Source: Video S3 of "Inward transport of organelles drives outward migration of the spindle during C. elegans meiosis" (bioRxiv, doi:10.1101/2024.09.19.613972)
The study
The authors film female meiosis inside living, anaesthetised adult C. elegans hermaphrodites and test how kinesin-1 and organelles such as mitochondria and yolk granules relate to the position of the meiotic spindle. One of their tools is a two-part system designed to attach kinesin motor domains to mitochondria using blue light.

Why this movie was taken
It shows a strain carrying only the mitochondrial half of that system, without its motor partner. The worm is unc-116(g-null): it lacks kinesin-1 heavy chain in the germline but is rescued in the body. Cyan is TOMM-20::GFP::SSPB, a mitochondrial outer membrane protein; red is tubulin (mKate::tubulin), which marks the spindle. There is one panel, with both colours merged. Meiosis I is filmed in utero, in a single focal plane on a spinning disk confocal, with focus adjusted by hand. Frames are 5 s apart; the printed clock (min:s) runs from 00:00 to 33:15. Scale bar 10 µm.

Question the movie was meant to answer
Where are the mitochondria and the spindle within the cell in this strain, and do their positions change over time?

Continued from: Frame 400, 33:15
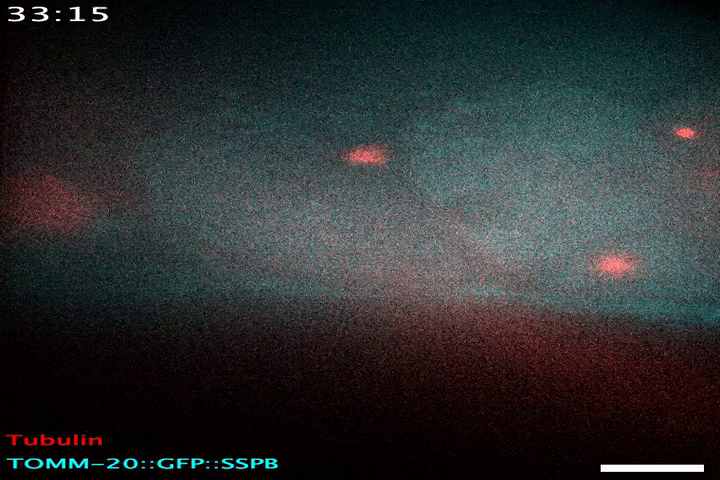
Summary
An oocyte nucleus that has not reached the cortex seems to set where the meiosis I spindle starts. The leading nucleus gains tubulin, then shrinks by 08:20 as its envelope probably breaks down. Microtubule bundles cross it from about 08:30 and form a dense, acentrosomal mass by 10:10, away from the flanking surfaces. The mass condenses, and between about 12:00 and 13:25 the oocyte is probably ovulated into the spermatheca. At 17:15-18:35 the zygote enters the uterus and carries its spindle about 13 µm; this is passive transport. The spindle then holds still, deep inside, until about 26:30, brightening before it moves. It then rounds up (27:25), becomes a barrel aligned with its path, and by 29:50 has travelled about 6 µm, fastest at 28:15-29:10. It moves about 3 µm more by 30:55 while leaving the plane in depth, and after refocusing at 31:55 is only about 4 µm long. In other work, shortening and dynein-driven late movement mark the approach to anaphase (PMC13692239); that is probable here. The spindle ends about 2-3 µm from the boundary with the neighbouring embryo, with no visible chromosome separation. TOMM-20-labelled mitochondria surround it and reach the periphery whenever the focus allows a judgement.

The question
In this strain, mitochondria spread through the cytoplasm to the cortex, with no progressive inward packing. The telling times are after ovulation (20:00, 25:40), when wild-type mitochondria have moved inward (PMC13692239); the earlier spread (00:00, 10:15) is only the starting state. Their pattern changes only briefly, into streaks during ovulation. The spindle forms in the former nuclear area (10:15), stays about 7-9 µm from the nearest visible cortex once in the uterus (20:00, 25:40), then moves late toward the end facing the embryo (29:10, 33:15). The movie answers partly: early positions are clear, but a single plane hides cortex above and below, TOMM-20 is blurred at the end, and cortical contact is unproven. In the study's companion movie with both halves of the system, mitochondria form a compact ball, but one worm of each kind cannot show that absent kinesin-1 causes these positions.

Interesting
1. The spindle stays deep through ovulation and transit, although mitochondria are drawn into streaks. The cytoplasm may hold the spindle, or flow may be symmetrical around it. The depth is fairly certain in this plane, the holding a guess. Track yolk, ER and spindle in 3D, and perturb ER or actin.

2. The spindle fades at 30:15-30:35 while mitochondria stay sharp, and reappears on refocusing. It therefore probably moved in depth, and the in-plane gap of 2-3 µm and the 1 µm slip back after 31:55 may not measure its true distance from the cortex. Movement in depth is fairly certain, its direction and size unknown. Image z-stacks with membrane and histone markers, and deplete dynein acutely.

3. Large tubulin-rich bodies appear beside the oocyte during ovulation, then round up behind the zygote (20:00-21:25). They may be somatic gonad cells deformed by its passage; refocusing may contribute. Their presence is certain, their identity is not. Add spermathecal, sheath and nuclear markers, and compare with wild type.

